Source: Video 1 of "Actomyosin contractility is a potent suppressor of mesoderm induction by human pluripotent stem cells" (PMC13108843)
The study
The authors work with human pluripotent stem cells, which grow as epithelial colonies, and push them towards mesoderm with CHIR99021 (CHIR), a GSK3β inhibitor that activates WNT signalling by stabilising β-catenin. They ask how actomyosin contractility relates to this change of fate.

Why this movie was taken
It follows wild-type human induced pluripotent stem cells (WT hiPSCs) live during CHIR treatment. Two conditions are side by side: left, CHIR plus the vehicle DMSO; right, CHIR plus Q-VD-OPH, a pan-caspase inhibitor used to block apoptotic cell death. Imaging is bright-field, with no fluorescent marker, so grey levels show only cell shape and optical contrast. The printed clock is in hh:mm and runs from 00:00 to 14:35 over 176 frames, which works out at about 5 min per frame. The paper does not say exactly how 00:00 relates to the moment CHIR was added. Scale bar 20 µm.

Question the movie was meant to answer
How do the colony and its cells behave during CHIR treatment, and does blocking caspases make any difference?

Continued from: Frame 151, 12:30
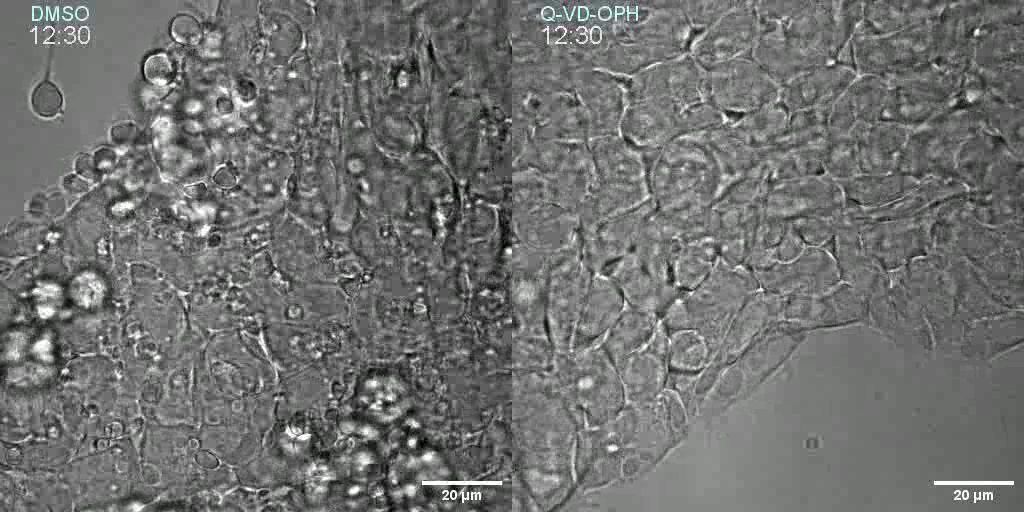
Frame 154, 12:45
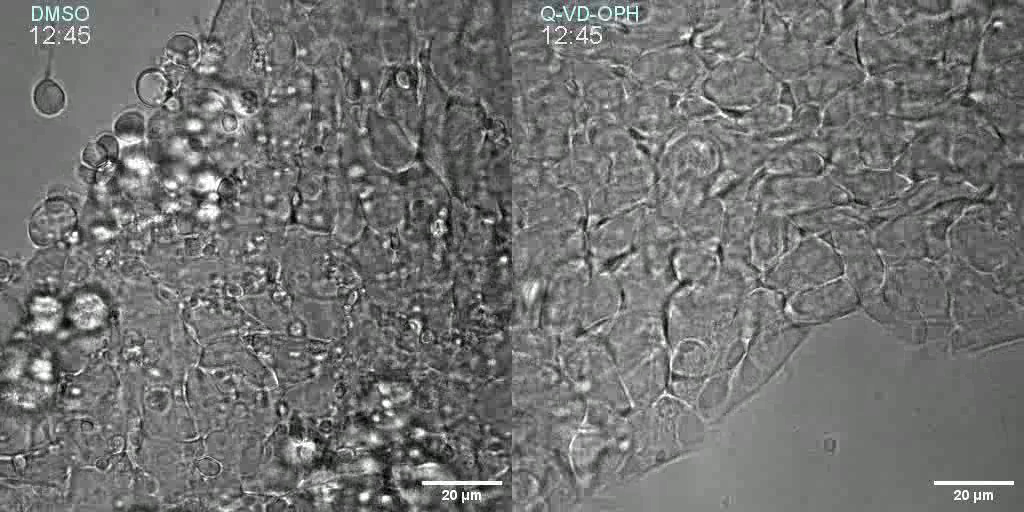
Apoptosis now spreads through the DMSO margin, and the elongated mass that appeared there by 12:30 proves to be a dying cell rather than old remains. It keeps a sharp outline at 12:35, then breaks by 12:40 into refractile lobes, which reach the bleb bases by 12:45. Farther along, a broad lobe about 13 µm wide balloons out within 5 min and by 12:45 is a nearly closed, 12 µm sphere containing granules. Pressure probably pushed cytoplasm through a weak or detached cortex. With the taut edge beneath the blebs now obscured by fragments, my nonlethal interpretation weakens: some of this blebbing probably preceded death. The teardrop, still tethered, loses its process and becomes smoother, without fragmenting.

With Q-VD-OPH, the cusp draws back only about 3 µm while the lower flank spreads as a thin lamella. Behind the cusp, borders sharpen into a polygonal outline, probably from junctional tension or raised edges. These cells remain intact, so active remodelling still proceeds without visible apoptosis.

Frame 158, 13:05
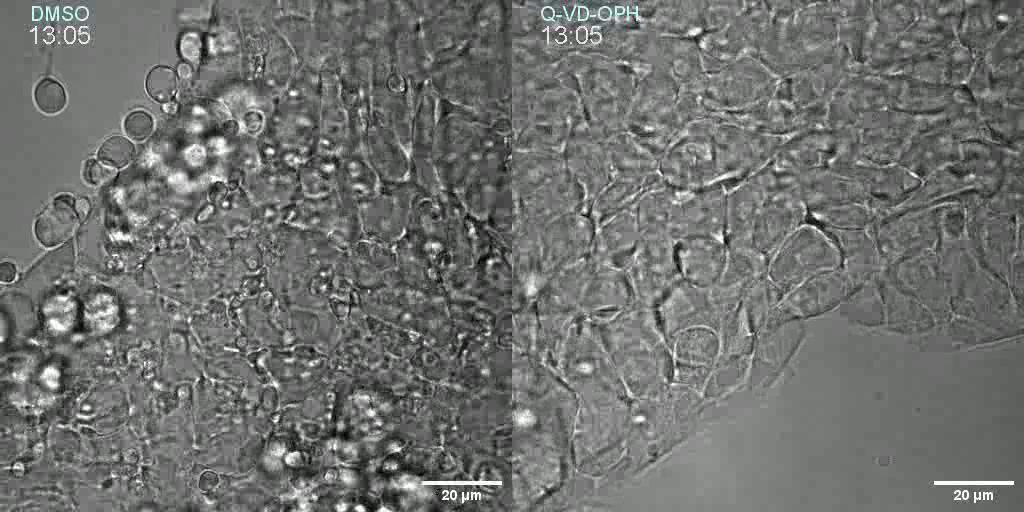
The dying DMSO cells at the margin now shift from active blebbing toward larger, longer-lived spheres. Between 12:55 and 13:00, two neighbouring blebs about 6 µm wide give way to one about 10 µm wide, probably by merging or by one swelling over the other, and the large granular sphere persists. Blebs of healthy cells usually retract within minutes as actomyosin reassembles beneath the membrane. Persistence here suggests failed cortical repair, weakening my nonlethal reading further. Behind them, the fragmenting mass rearranges into a cluster of rounded lobes by 13:05. Yet a taut, thin edge toward the older twin corpses is visible again, so part of the living sheet still spans the margin; those corpses shift about 4 µm inward, while the tethered cell stays put.

With Q-VD-OPH, the margin largely holds. An inner cell sharpens into a 12 µm ring by 13:00, then loosens without fragmenting or visibly dividing. Behind the cusp, a multicellular corner thickens as borders bend toward it, consistent with local junctional tension.

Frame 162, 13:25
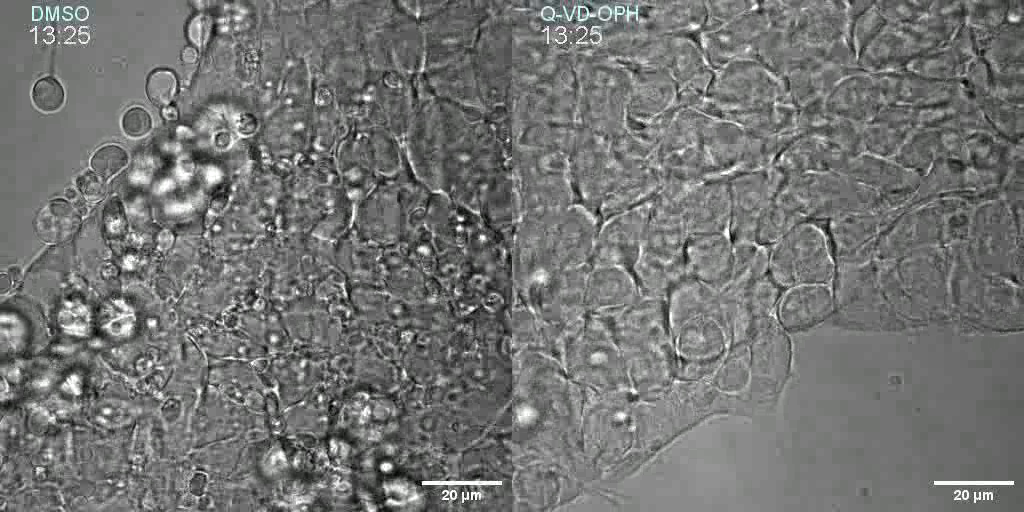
The dying DMSO cells at the margin hold their blebs, and the membrane state of the largest one cannot be read here. The large granular bleb keeps a crisp outline until about 13:15, then its rim pales at 13:20-13:25 while its granules and the neighbouring blebs stay sharp. Leakage of dissolved contents could pale it, as in the secondary lysis that often ends apoptosis in cultures without phagocytes, but so could a small change in its height, and its size hardly changes. Behind it, the dying mass draws into a compact cluster of lobes, and at one end a smooth-edged oval body about 10 µm long becomes distinct by 13:20. The twin corpses shift about 4 µm inward, so the sheet probably still pulls.

With Q-VD-OPH, one flank extends a thin lamella by about 5-8 µm, mostly by 13:20, while the other draws back about 4 µm and straightens. At the step between them, two cells become smoothly rounded in outline, perhaps from cortical tension or raised edges, without blebbing or fragmenting.

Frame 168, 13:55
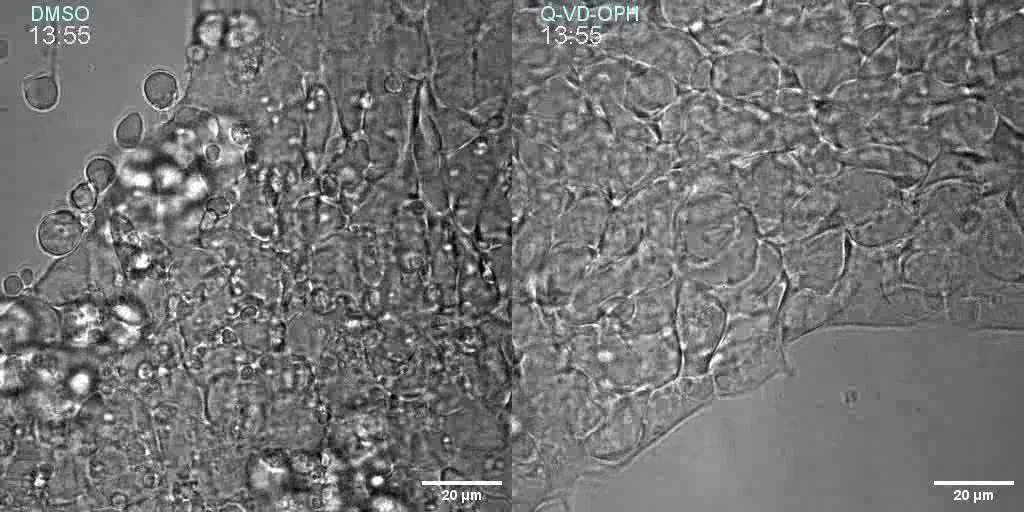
The DMSO margin keeps its blebs sealed. The large granular bleb regains a crisp, nearly complete outline by 13:35 and holds it, which argues against leakage and favours a change of height or focus. A neighbouring flattened lobe narrows at its base and rounds to about 7-8 µm by 13:55, as expected of poorly retracted blebs held by membrane tension. I cannot see whether they detach. The twin corpses lose their smooth, round outlines from about 13:40, which may mean collapse, but height or focus could do the same. A thin living edge still spans the gap. Deeper in the sheet, paired borders draw out into a long spindle, perhaps from directional pulling.

With Q-VD-OPH, the marginal step collapses mostly by 13:35, retreating about 5-6 µm and leaving a pointed cusp. A raised border runs inward from it, consistent with uneven tension. The two rounded cells lose their smooth outlines without fragmenting, so reshaping remains reversible.

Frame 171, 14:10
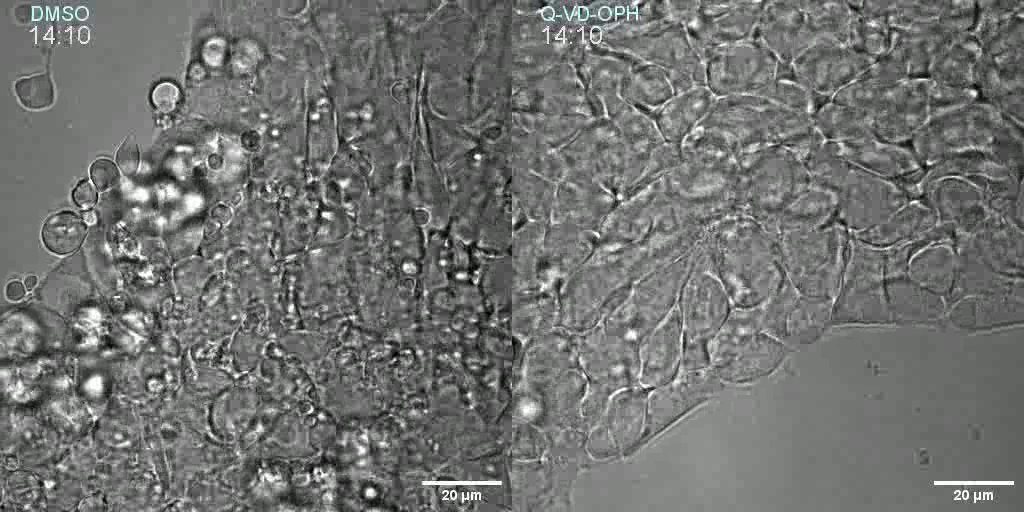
With Q-VD-OPH, cells just behind the margin realign together, as if pulled toward one shared point. The change is abrupt: between 13:55 and 14:00 this zone alters more than in any other 5 min since 09:10, while part of the sheet far from the margin changes little, so a focus shift of the whole field cannot explain it. Most of the raised borders flatten by 14:00, and by 14:05-14:10 new borders outline elongated cells that fan out from a focus roughly 35-40 µm inside the sheet. A local pulse of actomyosin contraction could stretch neighbours this way, although crawling edge cells pulling outward, or a local change in tissue height, would look similar. The cusp smooths while the margin largely holds, so tension probably redistributes inward rather than driving retreat. No cell visibly fragments.

The DMSO margin holds its large granular bleb, but its spheres no longer behave alike. One, about 8-9 µm wide, turns refractile within 5 min by 14:05; it looked refractile at 12:15-12:35 before clearing, so a change in height is likelier than condensation. A neighbour narrows into a pointed teardrop, as if deflating or being pulled. The tethered cell becomes angular without fragmenting, which fits renewed adhesion or uneven tension. No spread cell clearly starts dying.

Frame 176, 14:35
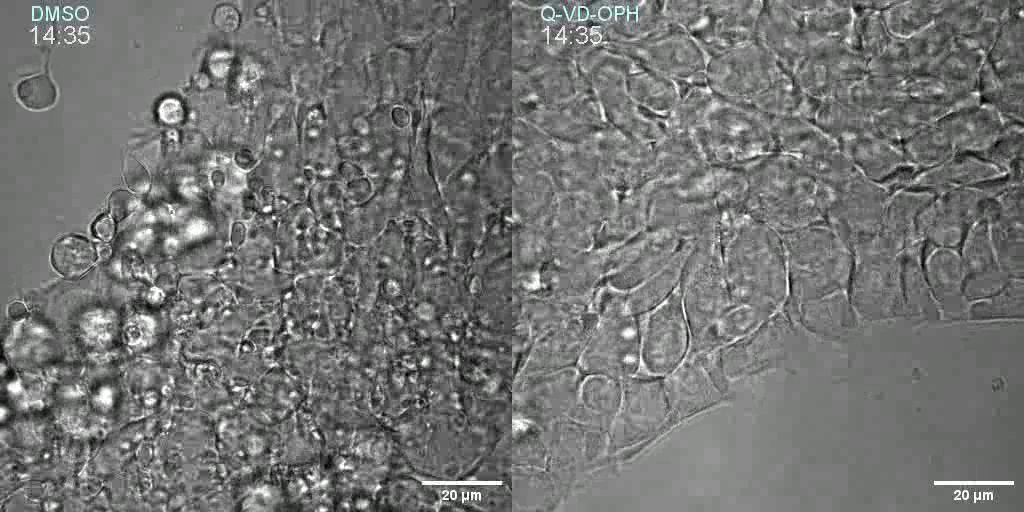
Actomyosin probably still tightens the DMSO margin: its chain of blebs moves about 6 µm along the edge toward the twin corpses, which shift only about 2 µm, so the thin living edge between them shortens; uniform drift cannot explain that. The large granular bleb persists. The pointed bleb fills out toward an oval by 14:25, then turns pointed and pale again, so it neither simply deflates nor recovers. The twin corpses look rounder again from 14:20, so height or focus probably caused their earlier blur. The tethered cell stays angular, about 10 µm across, without fragmenting, and no spread cell clearly starts dying.

With Q-VD-OPH, the fan relaxes: its elongated cells widen into smooth outlines up to about 20 µm across by 14:30, with a thin lamella between them and a margin that barely moves. The focal pull was therefore transient.

Overall, the visible apoptosis of the CHIR-treated DMSO colony is absent under caspase inhibition, yet compaction, border remodelling and retraction persist. Movement of both sheets also precedes the first clear deaths in DMSO by hours. Contractility is thus probably upstream or independent of caspases, though fate is not visible here.

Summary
Human pluripotent stem cells form an epithelium in which cadherin junctions transmit actomyosin tension. CHIR stabilises β-catenin, which supports adhesion and also drives WNT target genes. At 00:00 both colonies are flat, continuous sheets with faint borders. Compaction is already measurable with Q-VD-OPH by 01:50, where one side of the field moves about 10 µm inward and the other about 3 µm, and in DMSO by 03:40. Raised borders cluster on these faster-moving sides from about 02:45-03:05, and by 05:30 they form a shifting network across most of the epithelium, probably through tension, crowding or overlapping edges.

Both sheets then draw back from bare substrate, which enters view at about 06:15-06:20 with Q-VD-OPH and 08:15 with DMSO. Graded movement within each field, in opposite directions, means stage drift cannot explain it all.

In DMSO, cells round up at the field's edge from about 05:45, neighbours contract, bleb and fragment between 06:35 and 07:20, and further deaths follow until 09:55; after a pause, death resumes at the margin around 12:25-12:45. Persistent blebs line that edge to 14:35. With Q-VD-OPH, no cell visibly fragments. The margin alternates between retreat and thin spreading while inner borders keep reshaping, including an abrupt fan-like alignment at 14:00-14:10 that relaxes by 14:30.

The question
The movie answers partly. Under CHIR, both colonies change from flat sheets (00:00) to sheets with prominent borders that retract (09:10, 11:30, 14:35). Blocking caspases makes a clear difference to death: refractile, lobed corpses accumulate in DMSO at 09:10, 11:30 and 13:05 but not with Q-VD-OPH. Compaction, remodelling and retraction continue without visible apoptosis, and start before it in DMSO, so they probably do not require caspase activity. This fits contractility acting upstream of death or separately from it, but does not distinguish the two. With one small field per condition, no CHIR-free control and no markers, the movie cannot compare rates, attribute changes to CHIR, measure tension or show fate.

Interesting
First, sheet compaction precedes visible death by hours (by 03:40 against about 05:45-06:35 in DMSO). Tension might prime cells to die, or both might follow CHIR separately. Confidence is high for the order and low for the link. Traction force microscopy, myosin inhibition and a live caspase-3 reporter, with and without CHIR, would test it.

Second, DMSO deaths come in bursts, with neighbours rounding within about 25 min (06:35-07:00). Mechanical coupling or a local death signal could link them, or they could coincide by chance. Confidence is moderate for the clustering and low for the cause. Spatial statistics over more fields would help.

Third, DMSO marginal blebs persist: a large granular one lasts from 12:45 to 14:35. Failed cortical repair in dying cells seems likely, but sublethal blebbing remains possible. Confidence is high for the persistence and low for viability. Actin, ezrin and myosin reporters with annexin V and a membrane-impermeant dye would help. Repeats would show whether the bleb-poor Q-VD-OPH margin is caspase-dependent.

